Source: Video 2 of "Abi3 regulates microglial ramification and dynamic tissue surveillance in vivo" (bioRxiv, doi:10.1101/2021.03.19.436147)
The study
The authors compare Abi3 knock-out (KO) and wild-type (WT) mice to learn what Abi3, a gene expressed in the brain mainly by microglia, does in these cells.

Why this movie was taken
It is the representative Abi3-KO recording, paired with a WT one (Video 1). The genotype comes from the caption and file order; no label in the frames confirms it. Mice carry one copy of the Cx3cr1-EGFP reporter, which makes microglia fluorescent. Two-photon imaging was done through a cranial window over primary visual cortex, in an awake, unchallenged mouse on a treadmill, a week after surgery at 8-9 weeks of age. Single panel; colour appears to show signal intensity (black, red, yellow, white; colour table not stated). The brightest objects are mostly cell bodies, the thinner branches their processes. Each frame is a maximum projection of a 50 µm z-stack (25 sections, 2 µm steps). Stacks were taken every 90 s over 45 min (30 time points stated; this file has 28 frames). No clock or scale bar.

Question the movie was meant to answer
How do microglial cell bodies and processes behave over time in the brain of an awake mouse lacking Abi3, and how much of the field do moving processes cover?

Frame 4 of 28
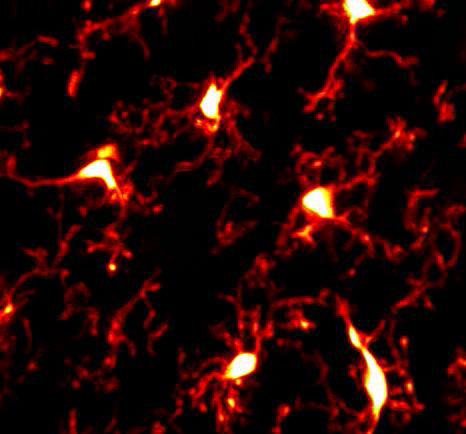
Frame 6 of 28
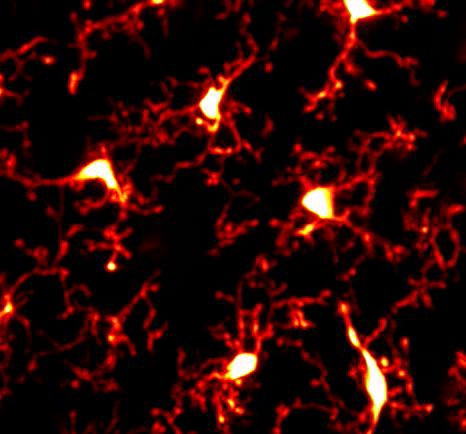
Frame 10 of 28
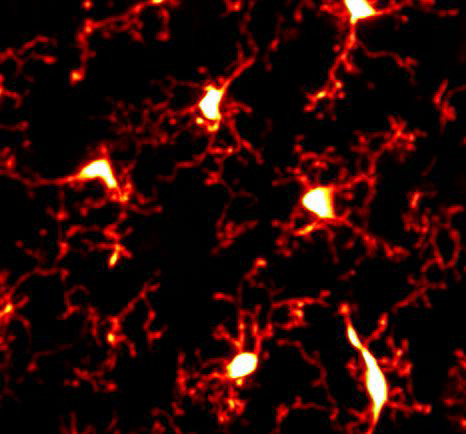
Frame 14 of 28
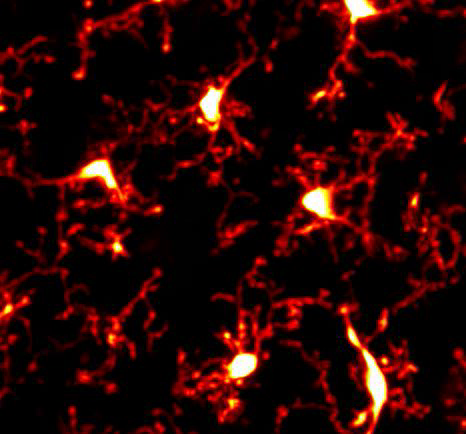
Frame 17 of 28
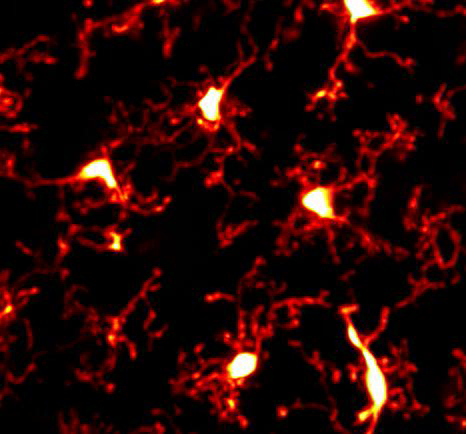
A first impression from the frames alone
A lattice of side twigs builds along one branch, then is lost in the same step as that branch's tip. Seen: beads under the long side process (frames 1-5) become short uprights and crosslinks to a lower twig (6-11), giving ladder-like outlines. The lattice loosens over 14-17 and is almost gone at 18, when the shaft looks brighter and the forked tip is lost. Notes report the tip retreat but not this lattice. Inference: the branch may withdraw as one unit, returning twig cytoplasm to its shaft, which suggests a branch-wide signal such as calcium or cAMP rather than independent twig flicker. A change in depth of the whole branch is the main alternative.

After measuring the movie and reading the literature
Twig bridges fade slowly; branch tip retracts abruptly
On one branch of one immune cell in a mouse brain, small side twigs grew and then mostly faded over several minutes before the branch's tip suddenly pulled back, so the main loss of twigs and the loss of the tip were not a single step.

Microglia keep remodelling their branches. The first reader proposed that one branch lost its side twigs and tip as a unit. This can be judged on one branch of one cell, in one movie. Two tests it needs cannot be run: the z-stacks are absent, so depth and fluorescence balance are open, and there is no signalling reporter, so calcium or cAMP is untested.

What is seen: links between an upper process and a lower twig build to a peak at frames 9-10, although the closed ladder outline depends on threshold. The forked tip falls from 9.7 to 1.1 between frames 17 and 18 while the shaft rises from 34.1 to 48.7, each the largest such change of 27 steps. Field drift or blur does not explain it.

What fails is the claim of one shared step. The links were at 38% of peak by frame 17, and 76% of their loss from frame 10 to 18 was done. A stub and the lower twig last to the end, and the tip partly returns at frames 19-20. Tip and link changes show no correlation in any variant, nor is their joint fall unusual (p=0.21-0.40). That test is weak, however: it would miss a modest coupling most of the time, so independence is inferred.

Some results go the other way. The three-part coincidence at frame 18 has p=0.013-0.034, uncorrected for choosing this site after viewing. Once the frame 9 dropout is removed, shaft and tip anticorrelate (r=-0.49, p=0.012), but without frame 18 this is -0.23, p=0.28, and varies with threshold. A retracting tip may brighten its own shaft. The apparent match between shaft gain and tip-plus-link loss does not survive a change of threshold, and the shaft also flares at frame 25 with little tip or link change.

A geometric screen finds 36 distinct similar coincidences in the wild-type movie and 3 here, including this one. These are boxes, not traced branches, so nothing is claimed about Abi3.

The source paper reports total dynamic area only; Fig. 3k appears to show this field without resolving this event, and the supplement text adds no branch time course. The nearest paper opened describes processes acting independently and calcium spread limited at branch points; constant extension and retraction is standard. What is left is one suggestive step.

I conclude, at about 65%, ordinary twig turnover followed by a partly reversible tip retraction. Unit withdrawal (15%) and depth or motion (20%) are not excluded.

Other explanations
(1) Whole branch withdraws as a unit, returning twig cytoplasm to shaft (about 15%). FOR: the three-part coincidence and the tip-shaft anticorrelation above; the +14.6 shaft gain matches -8.6 tip and -5.9 links at threshold 60. AGAINST: the balance depends on threshold (net -6.6 at 0, -4.3 at 30, -0.1 at 60, +5.9 at 100, +10.0 at 140); shaft and links never anticorrelate significantly (r=-0.11 to 0.30); the shaft jumps +10.6 at f24->25 with tip -1.0 and links +0.4; the neighbourhood total was already down from 98.7 (f8) to 64.8 (f17); maximum projection does not conserve signal.
(2) Depth, tilt or residual motion (about 20%). FOR: at f9 tip (8.2->2.7) and shaft (35.4->23.1) dip and recover in one frame; shaft flares of one or two frames at f18-19 and f25. AGAINST at f18: no neighbour shift, ordinary sharpness, shaft brightens, tip stays below its f10-17 mean of 10.4 for all 11 remaining frames. Not excluded without z-stacks.
(3) Projection overlap may add to any of these: the lower twig seems to arise from a different stalk of the cell (visual judgement).
(4) Calcium or cAMP trigger: untested.

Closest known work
Nearest: PMC12772526 (opened, passages) says microglial processes act independently with no overall synchrony, and calcium spread appears limited by branch points. Same: branch-level, not cell-wide, behaviour. Differs: does not treat side twigs and tip of one branch. Left as new: only this one anecdotal coincidence at f18, unproven.
PMC7402678 (opened, passages): after status epilepticus 93% of extending, 45% of stable and 38% of retracting processes show calcium activity; gives no support to calcium as the usual trigger of withdrawal. Differs: no side-twig analysis in passages read.
PMC12993954 (opened, passages): Arp2/3 inhibition retracts secondary and tertiary branches and cuts surveillance; lists Abi3 in the microglial WAVE complex. Differs: drug and Cyfip1 loss, not spontaneous events.
PMC7982483 (opened, passages): review; processes constantly extend and retract; norepinephrine causes retraction.
Not opened (search result only): PMC11709401, PMC8565913. The primary cAMP-filopodia paper was searched for and not returned.

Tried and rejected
First boxes cut the shaft; redrawn after viewing pixels, their numbers unused. The shaft-gain balance survives moving the boxes but not changing threshold. The independence claim of my first draft was withdrawn: it was underpowered, and the zero shaft-tip correlation was caused by the f9 dropout. Drift, field-wide blur and splicing at f18 were tested and not found. A bead travelling from the lower twig to the shaft is not claimed: the brightest spot jumps between structures. The geometric screen cannot compare genotypes: 1 movie each, denser WT field, overlapping boxes.

